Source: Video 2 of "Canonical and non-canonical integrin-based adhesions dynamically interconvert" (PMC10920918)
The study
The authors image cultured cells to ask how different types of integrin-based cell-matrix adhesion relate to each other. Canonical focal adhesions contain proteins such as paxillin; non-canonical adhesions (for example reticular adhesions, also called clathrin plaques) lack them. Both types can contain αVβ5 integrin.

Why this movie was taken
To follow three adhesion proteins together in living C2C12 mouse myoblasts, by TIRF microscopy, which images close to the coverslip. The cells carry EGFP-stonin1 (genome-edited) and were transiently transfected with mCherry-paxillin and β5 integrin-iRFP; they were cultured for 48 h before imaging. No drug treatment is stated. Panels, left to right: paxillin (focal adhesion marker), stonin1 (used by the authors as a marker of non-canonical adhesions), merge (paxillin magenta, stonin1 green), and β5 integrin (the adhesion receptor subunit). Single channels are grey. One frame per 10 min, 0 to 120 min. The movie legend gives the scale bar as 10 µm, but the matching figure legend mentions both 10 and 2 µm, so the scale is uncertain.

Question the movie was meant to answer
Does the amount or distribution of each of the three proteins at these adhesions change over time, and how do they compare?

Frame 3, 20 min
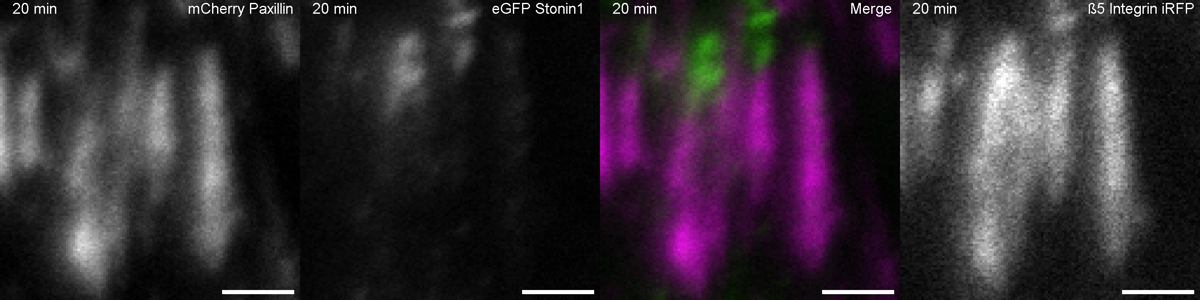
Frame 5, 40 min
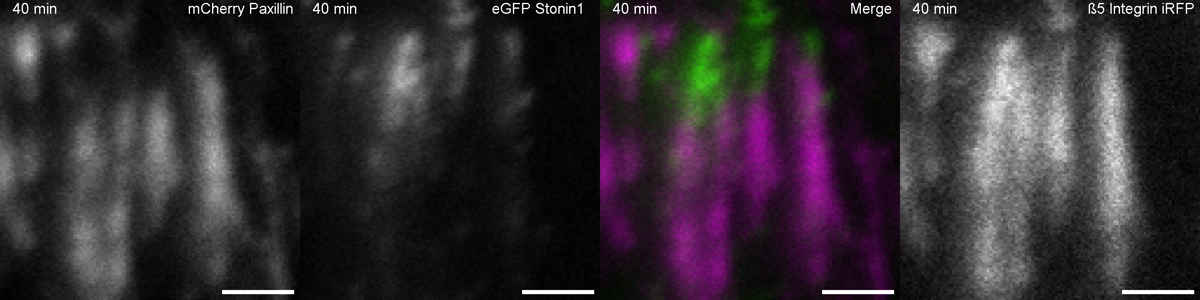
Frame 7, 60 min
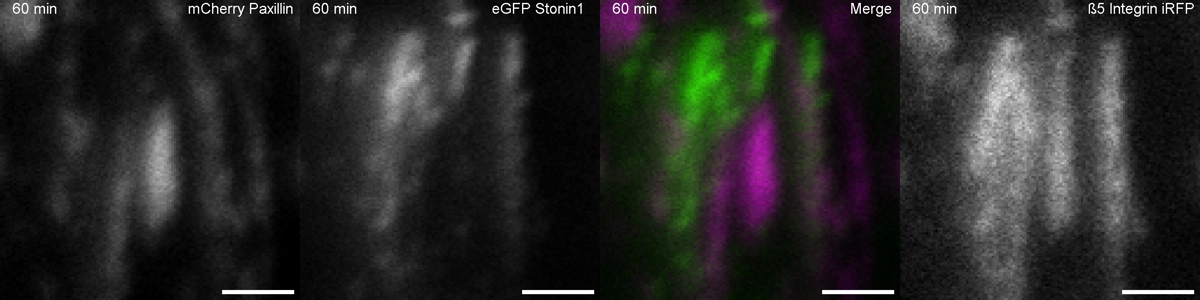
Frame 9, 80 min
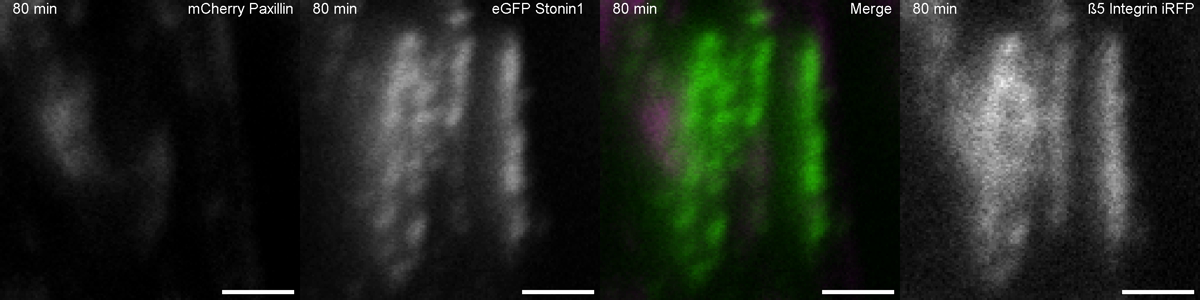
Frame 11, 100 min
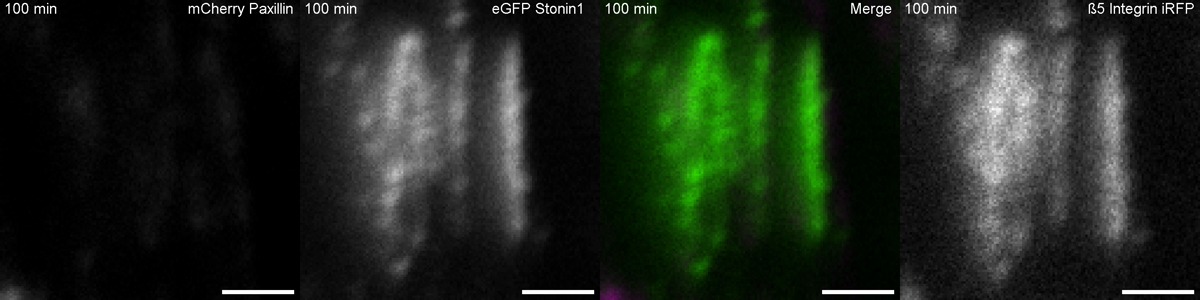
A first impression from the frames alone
The last focal adhesion concentrates paxillin just before it collapses. Seen: as paxillin falls in the cluster and bar, the middle streak sharpens into a spindle that is brighter at 50 min than at 40 min. It stays strong at 60 min, then drops by more than half by 70 min and is faint by 80 min. Bleaching cannot produce the gain. Inference: load shed by failing neighbours may pass to this streak, reinforce it briefly and then exceed or lose its support, as in a load-sharing cascade. Paxillin released nearby could also be recaptured, or the streak may simply be sliding and compacting.

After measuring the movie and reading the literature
Last bright streak slides, then fades like neighbours
In one group of four cell-anchoring streaks, the one that fades last shifts along its own axis and briefly gains peak brightness while its total paxillin stays nearly flat, then loses over half in ten minutes; nothing measured shows that it took load or protein from its neighbours.

No force, actin or perturbation data exist here, and the event is one streak in one movie, so load transfer cannot be tested. What can be tested is whether the streak gains paxillin, and how its neighbours behave.

As this group of C2C12 focal adhesions loses paxillin and gains stonin1, the middle streak is the last of four to lose half its signal: 42 min for the cluster, 50 for the bar, 53 for the finger, 66 for the middle. Its peak does rise from 40 to 50 min, 150 to 188 raw, 124 to 167 by fit, while bar and cluster fall and beta5 integrin stays flat. A global exposure change cannot do that.

The rise is smaller than it looks. It starts from a dip: 30 min already stood at 176 (fit 140). Three integrated measures rise only 4-11% and are lower at 60 than at 30 min; a fourth, with local baselines, rises more, but its baselines fall with the neighbours. The streak does not narrow. The finger beside it has its own one-frame peak rise of 15% at 20-30 min with a flat total. All four streaks show a steep ten-minute loss (47-63%), so the sudden fall is not special. Nor is it the last paxillin in view: a left blob is brighter at 80-90 min.

What is plain is that the streak shifts. Its outer part falls 150 to 37 while its inner part rises 43 to 99, with beta5 rising there too. Early on all four centroids move the same way, but only three of four show sustained outer retreat; the bar does not, and the cluster and finger reach the field edge.

The best account is a shifting adhesion disassembling on its own later schedule. The paper describes such inward sliding and its Discussion cites Fig. 5c,d. Fig. 5c shows the 60-min survivor but not 40 or 50 min; Fig. 5d averages 36 adhesions. That down is inward is inferred.

Load sharing predicts gains when neighbours lose. That holds in two of eight steps, the very interval noticed, and both gains are tiny; in five steps all fall together. Paxillin/beta5 in the brightest pixels does rise (0.76 to 1.03 over 40-60 min, 0.95 at 30), so brief enrichment remains possible. Optogenetic work shows traction rise, sliding and disassembly at one adhesion, a neighbour-independent alternative, untested here. What remains new is one streak's timing.

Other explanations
(1) Load shed from neighbours reinforces the streak. The test it needs (force, ablation, other cells) cannot be run. The proxy available goes mostly against it: over 8 steps the middle total rises while the neighbour total falls in 2 (40->50: +11k vs -382k; 50->60: +3k vs -468k), rises with the neighbours in 1, falls with them in 5; step correlations are +0.24 (bar) and +0.18 (cluster), 12 steps. FOR: those two opposite steps are exactly the claimed interval. About 0.07.
(2) Recapture of released paxillin: supply suffices (gain about 4.4k vs about 33k lost), but no transfer is shown. About 0.05.
(3) Local contractile burst, independent of neighbours, as in optogenetic KANK work: untested, no actin or myosin channel. About 0.13.
(4) Optical or display: for 40->50 min neighbours fall while beta5 is flat, against a global change. mCherry bleed-through into iRFP: a thin right-hand line gains 12.9 paxillin with 1.2 beta5, against strong bleed-through, though two other sites gain both (82.5/67.4, 27.0/19.7), so it is not closed. Local membrane height untested. About 0.1.

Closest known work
PMC10920918 (source, opened): nearest; same event, inward sliding with outer paxillin loss. What remains is only one streak's late timing and a one-frame peak. PMC11217342 (opened, passages): induced local traction rise, then centripetal sliding and rapid disassembly of one focal adhesion; force and myosin measured, vinculin followed, no neighbour transfer. PMC8007706 (opened, passages): beta3 integrin mutants with rapid inward-sliding adhesions and enhanced paxillin dissociation. PMC3726642 (search abstract only, not opened): adhesion growth rate constant when tension is reduced by 75%, a caution against reading growth as load. No direct match for neighbour load transfer in two searches, weak evidence.

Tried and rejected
Stage drift: frame shifts are about 1 px or less except a 5-px apparent beta5 shift at 0->10 min and a 2-px stonin1 step at 60->70 min, too small for the middle streak's 49-px centroid shift. Global gain or focus for 40->50 min: neighbours fall, beta5 flat. Bleaching cannot raise a signal; new paxillin also appears upper left at 30->40 min (36->83). Saturation: paxillin reaches 255 only at 0 and 10 min, so early totals and half-loss times may be affected. Lateral compaction: sigma does not fall. Movie 4's last frame is black and was excluded; its bright streak box was contaminated by another structure. Movie 3's right pair fades while the left adhesion gains (66k->127k); this superficially resembles transfer, but the left one was rising before the pair fell and the cell is respreading.

